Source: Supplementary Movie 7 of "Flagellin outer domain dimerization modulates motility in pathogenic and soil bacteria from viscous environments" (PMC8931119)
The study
The authors solve cryo-EM structures of flagellar filaments from several bacteria whose flagellin outer domains differ, and test whether these surface domains affect swimming. They compare E. coli K-12, enterohaemorrhagic E. coli (EHEC) O157:H7 and flagellin mutants.

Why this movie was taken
It shows wild-type E. coli K-12 strain AW405, the comparison strain, whose filaments have no outer-domain sheath. Cells were grown in tryptone broth, washed and suspended in motility buffer, then filmed by phase contrast at 30 frames per second (33 ms per frame; 21 frames, so about 0.7 s if each is one camera frame). There is one panel, with no fluorescent marker and no dye: flagella are not labelled. Printed words "Start" and "Stop" with arrows point at a cell in the first and last frames; the paper does not explain these labels. No scale bar or clock is visible in those frames.

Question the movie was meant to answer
How does a swimming cell of this strain move over time, does its motion or heading change, and if so for how long?

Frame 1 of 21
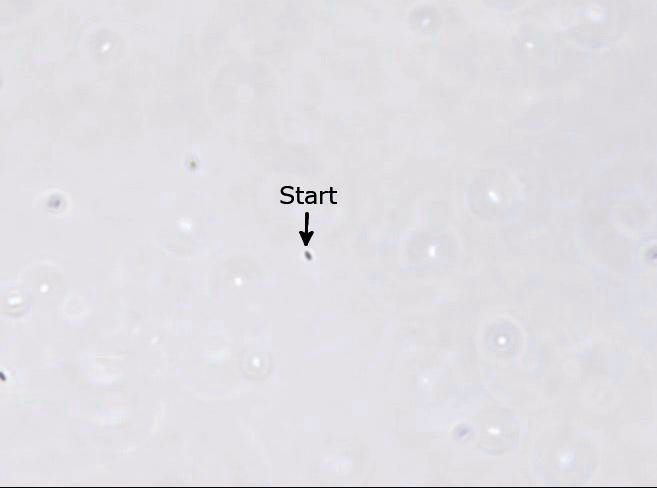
The marked *E. coli* cell is a free, separate rod suspended in fluid, and one frame cannot tell whether it is running, tumbling or drifting. It appears as a short, dark body in sharp focus, so it lies close to the focal plane, with its long axis oblique; most neighbours are blurred or ringed because they sit at other depths.

From other work, *E. coli* carries several flagella over its body, each a rotary motor driven by proton flow, a flexible hook and a helical filament of flagellin. When the motors turn counterclockwise, the filaments bundle and push the cell through a run of about a second. When phosphorylated CheY switches one or more motors clockwise, their filaments leave the bundle and change helical form, and the cell tumbles, typically for a tenth of a second or so, before setting off on a new heading.

The filaments are unlabelled and too thin to see here, so the body's path and orientation must stand in for them. This K-12 strain, without an outer-domain sheath, sets the baseline for asking whether flagellin's surface domains alter bundling or tumbling. "Start" may mark the beginning of a tumble or simply of a track; the coming frames must decide.

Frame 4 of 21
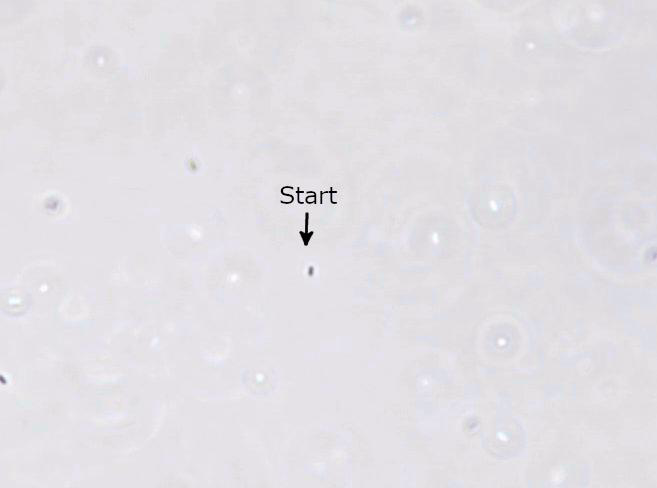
The marked cell is now swimming actively rather than being carried by flow: in three frames (about 0.1 s) it moves steadily away from its start, roughly one to one and a half body lengths, while neighbours stay almost in place or shift in other directions. Motion at this speed and in one direction far exceeds Brownian jitter, and fits propulsion by a rotating flagellar bundle, probably with most motors turning counterclockwise.

The body swings from oblique to nearly parallel with its path in the first frame step, then holds that alignment with only slight tilting. This could be the tail end of a tumble, as filaments rejoin the bundle, or simply wobble: in other work the body counter-rotates against the bundle and rocks when the two are not coaxial. A single swing without a clear stop or change of heading does not establish a tumble, so "Start" still cannot be assigned to one.

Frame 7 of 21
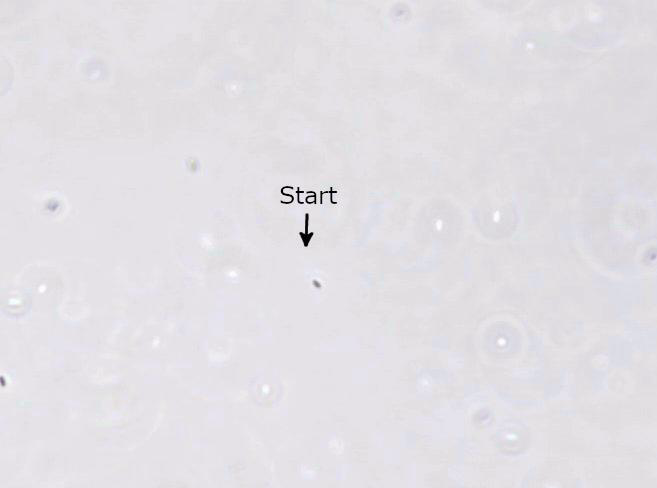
The cell keeps swimming, but its body no longer lies along its path. Over about 0.1 s it advances another one to one and a half body lengths at a roughly even pace, without a stop or reversal, so flagellar thrust persists. Meanwhile the long axis swings by about 50–60°, nearly all of it in the first two frame steps, and then almost holds. The track bends much less, leaving the body angled across it.

One motor may have switched clockwise and pulled its filament from the bundle, skewing the thrust while the remaining filaments keep pushing; in other work such partial unbundling turns the body without stopping it. Wobble is the main alternative: a body rocking around an off-axis bundle can be caught at very different angles at 30 frames per second, and some neighbours also change tilt between frames. A tumble is more plausible than before but still unproven; a lasting new heading would support it, while a swing back would favour wobble.

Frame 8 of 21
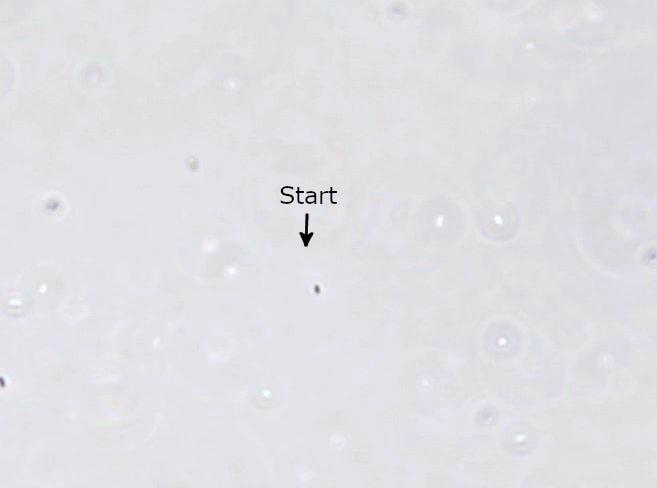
The cell is still being pushed forward, and its body has swung back toward its path. In one frame step (about 33 ms) it advances roughly half a body length, at its earlier pace, while its long axis turns by about 35° and ends within about 10° of the track. The path bends the same way but less, by about 20°, and returns close to the line it held at the start, so thrust continued while body and path swung together.

This return weakens the tumble reading and favours wobble, in which the body rocks around a flagellar bundle that is not coaxial with it and the cell traces a slightly helical path. In other work *E. coli* bodies counter-rotate at about 23 turns per second, with wide spread [PMC12173490], so successive frames can catch very different phases of the rocking. A brief partial unbundling followed by the filament rejoining could look similar and is not excluded, because the filaments are invisible. So far there is neither a stop nor a lasting sharp new heading.

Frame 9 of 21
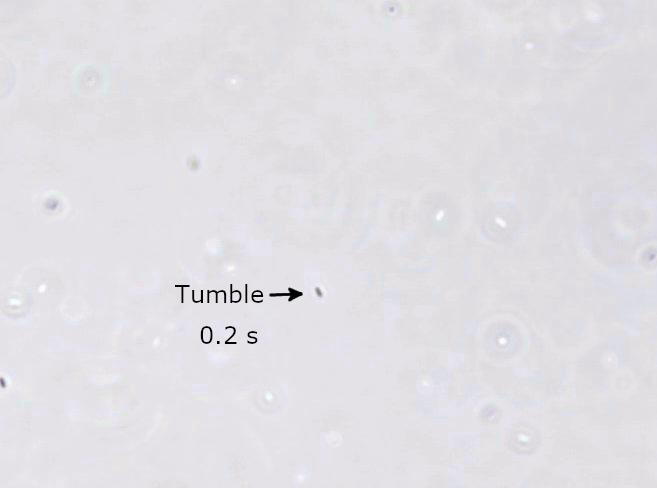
The authors now mark this cell as tumbling, so probably at least one motor has switched clockwise and its filament is leaving the bundle. The frame supports this only weakly. The cell advances about a third of a body length, its shortest step so far and about 40% below its average pace, as expected if thrust is failing, but the shortfall against its slowest running step is small. Its body tilts away from the path again, but only by about 15°, which is within the rocking already seen during swimming, and no lasting new heading is visible yet.

The label settles one earlier doubt: "Start" marks the beginning of the track, so the first 0.25 s or so is best read as a run, with the body's swings probably wobble. The tumble could still have begun a frame or two before the label, however. "0.2 s" probably gives the tumble's duration, about six frames. If so, the cell should now make little net progress while reorienting, then set off again once its filaments rebundle.

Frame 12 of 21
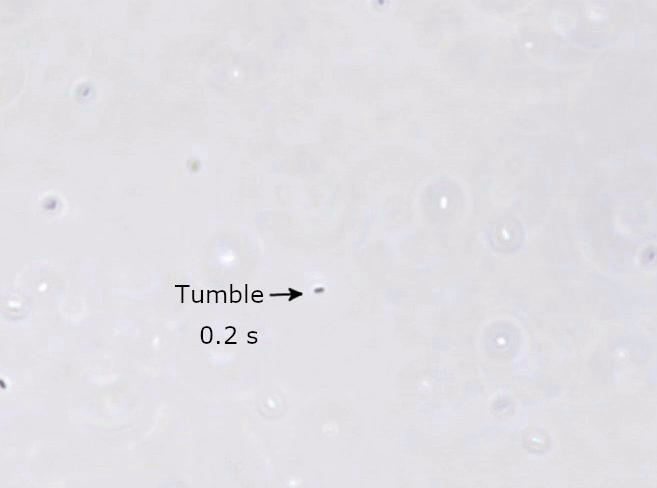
The cell is now tumbling convincingly: its forward motion has stalled and its body is being turned. Over about 0.1 s it makes almost no net progress, only a small fraction of a body length, whereas it covered at least a full body length in the same time while running. The stall comes first, with little rotation in the first frame step. The body then looks foreshortened, so it is probably tipping out of the focal plane, and reappears full length with its axis turned about 70–80°.

Wobble explains the turn but not the lost progress. Swimming toward or away from the viewer is unlikely, because the cell stays in focus. Probably one or more motors are turning clockwise, so their filaments have left the bundle and push the body sideways instead of adding to a common thrust. This supports the label at frame 9, which the motion then barely did. The turned body is not yet a new heading; renewed travel must show that.

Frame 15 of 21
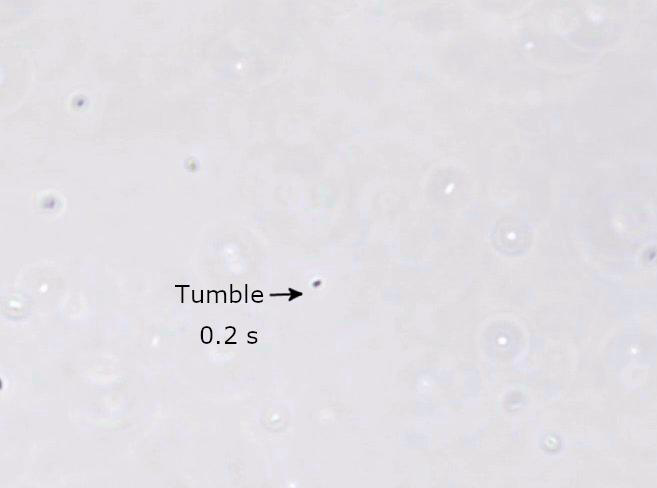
The cell is still tumbling: torque on its body is strong, but its filaments are not yet working together as a steady forward thrust. From frame to frame the long axis turns by roughly 45°, then 60° in the same sense, and then by nearly a right angle as the body shortens, probably because it is tipping out of the focal plane. Thermal rotation of a cell this size would probably give only several degrees in 0.1 s, so motors must be driving these turns.

The cell moves more than in the preceding stall, about a quarter to 0.4 of a body length per step. The first two steps carry it back the way it came, and the third turns aside and partly undoes them, leaving it about two-thirds of a body length behind where it stalled. The retreat may be a brief backward push from splayed, clockwise-turning filaments. It could equally be pivoting: a body swinging end over end about a point near one pole would shift its middle backward by about as much. Early, unstable rebundling is also possible. About 0.2 s have passed since the label appeared, matching its stated duration, yet no sustained new heading is visible.

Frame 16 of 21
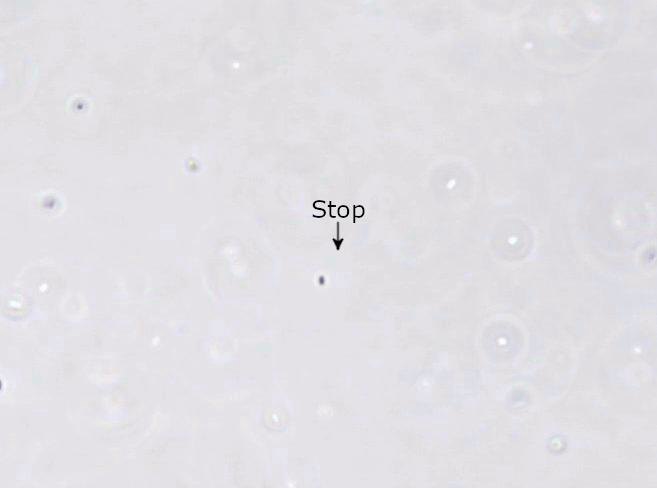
The tumble may be ending, but the cell has not yet clearly settled into a new run. In one frame step (about 33 ms) it moves roughly half a body length, close to its earlier running pace, so it is not stopping. That step lies roughly along the axis its body held in the previous frame, as expected if the filaments are beginning to push together again. Yet the body also swings by about 60° and now lies well across this displacement, so turning forces remain strong or the re-forming bundle is off-axis and the body is wobbling around it.

Probably the motors are returning to counterclockwise rotation and their filaments are rejoining the bundle. The authors' tumble label lasted seven frames, about 0.2 s, matching their printed duration. "Stop" probably marks the end of the track, since its arrow points ahead of the cell. Several further steps in one direction would confirm a new run.

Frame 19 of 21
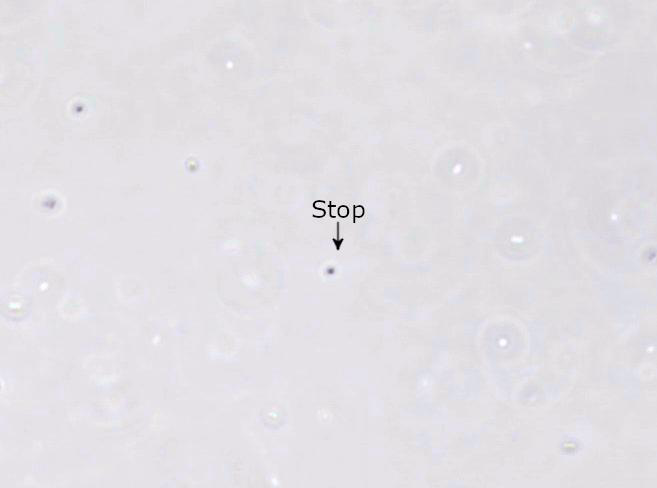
The cell has probably begun a new run: its thrust is again steady enough to carry it in one direction. Over about 0.1 s it advances about one and a quarter body lengths in three similar steps along a nearly straight path, unlike the stall and retreat of the tumble. The tumble has redirected it sharply, since this path lies about 120° from the first run in projection. The pace is a little below the average of that run. Probably most motors are turning counterclockwise again and the filaments have rebundled, perhaps not yet completely.

The body first swings by about 30°, to within some 15° of this path, then looks short and almost round for two frames while its halo widens. It is probably tipping out of the focal plane and starting to leave it, so some of its travel may be toward or away from the viewer and its true speed higher than it appears. Wobble around the re-formed bundle could also shorten it.

This supports the previous note's suggestion that the tumble was ending near frame 16, and so the authors' 0.2 s. Three steps are still a short sample of a run.

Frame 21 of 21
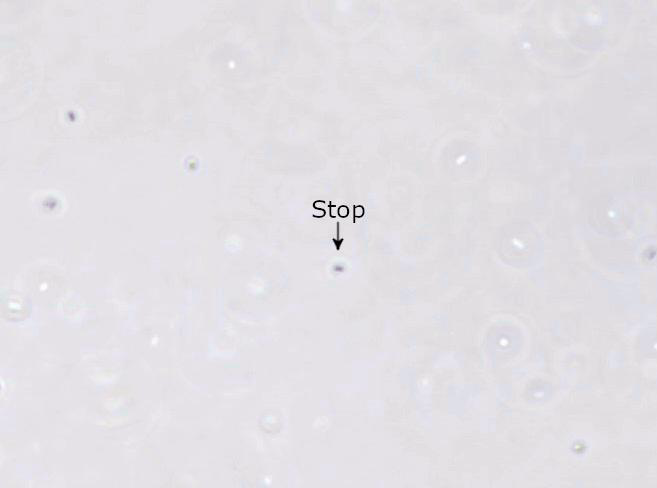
The cell is still running as the movie ends, so its flagellar bundle has probably re-formed and is holding together. Over two frames (about 0.07 s) it advances about 0.8 of a body length without a stall or reversal. Its path bends by about 30° from the preceding steps, however, so it ends nearly at right angles to the first run in projection; this could be wobble or a bundle still settling behind the body. Its body, almost round at first, lengthens again and ends within about 25° of its travel, so it is probably levelling out. Yet it also grows fainter and its halo keeps widening, so the cell is probably leaving the focal plane. Its pace, about 15% below the average of the first run, may therefore reflect travel in depth rather than incomplete rebundling.

The cell reaches the "Stop" arrow while moving, so that word marks the end of the track, not a halt. The movie therefore shows about 0.25 s of running, a tumble of about 0.2 s, and at least 0.1–0.2 s of renewed swimming. One cell shows that filaments without an outer-domain sheath can support this cycle; whether surface domains change it requires comparison with many cells of the other strains.

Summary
*E. coli* swims by rotating several helical flagellar filaments. In other work, counterclockwise rotation bundles them and drives a run, whereas clockwise switching by one or more motors breaks up the bundle and reorients the cell. The filaments are invisible here, so these states are inferred from the body's motion.

From 0 to about 0.25 s (frames 1–8), the marked cell runs steadily while its body and path rock together, probably because body and bundle are not coaxial. The authors mark a tumble at frame 9 (about 0.27 s). By frame 12, progress has stalled and the body has turned strongly. By frame 14 the cell has shifted nearly a body length back along its approach while its body keeps turning, and at frame 15 (about 0.47 s) it has turned aside again, as expected if the filaments are splayed. From frame 16 (0.5 s), net travel resumes, and by frame 19 it is steady, so the bundle has probably re-formed. The cell is still swimming at frame 21 (about 0.67 s), about 15% more slowly in projection than before and drifting out of focus, so some of its travel is probably in depth. Its projected heading over frames 16–21 is roughly 110° from its first run, starting near 120° and ending near 90°.

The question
The movie answers clearly for this one cell: it runs, tumbles, then swims off on a sharply different heading. Frames 1–8 show the first run, frames 9–15 the tumble, and frames 16–21 the new direction. The tumble lasts about 0.2 s by the authors' label. The motion agrees to within a frame or two, because its start is gradual and the return of thrust overlaps with continued body turning around frame 16.

The answer is only partial for the strain. One tumble and two incomplete runs cannot give typical durations or tumble frequency, and nothing here compares filaments with different surface domains. Motor switching and unbundling remain inferred.

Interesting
1. The turn is large. Tracking of *E. coli* gave a mean of 68° with a spread of 36° [PMC8291660]. Several motors may have switched together, as is common in labelled cells [PMC3917375], and in simulations two reversed filaments turn the cell more than one [PMC12173490]. A turn well above average is fairly secure in projection; its exact size and its cause are uncertain, since the new path is still bending and depth is unmeasured. Three-dimensional tracking with fluorescent filaments could relate angle to the number leaving the bundle.

2. The cell loses progress first (frames 9–11), then turns most strongly while shifting back along its approach (frames 11–14). Thrust may fail as the bundle loosens, before separated filaments exert large turning forces. The retreat could be a brief backward push, or the body swinging end over end about a point near one pole; the track fits both about equally well. Confidence is low to moderate: this is one event at 33 ms resolution. Filming labelled filaments and a marked cell pole at several hundred frames per second, over many tumbles, would test both.

3. Several neighbours keep travelling while this cell tumbles, whereas others stay nearly in place. Tumbling therefore looks like a decision within each cell, not a response to a shared disturbance. I am fairly confident of that, but the stationary objects could be stuck, paralysed or non-bacterial. Longer tracking, filament staining and a CheY-P reporter or *cheY* deletion would help.

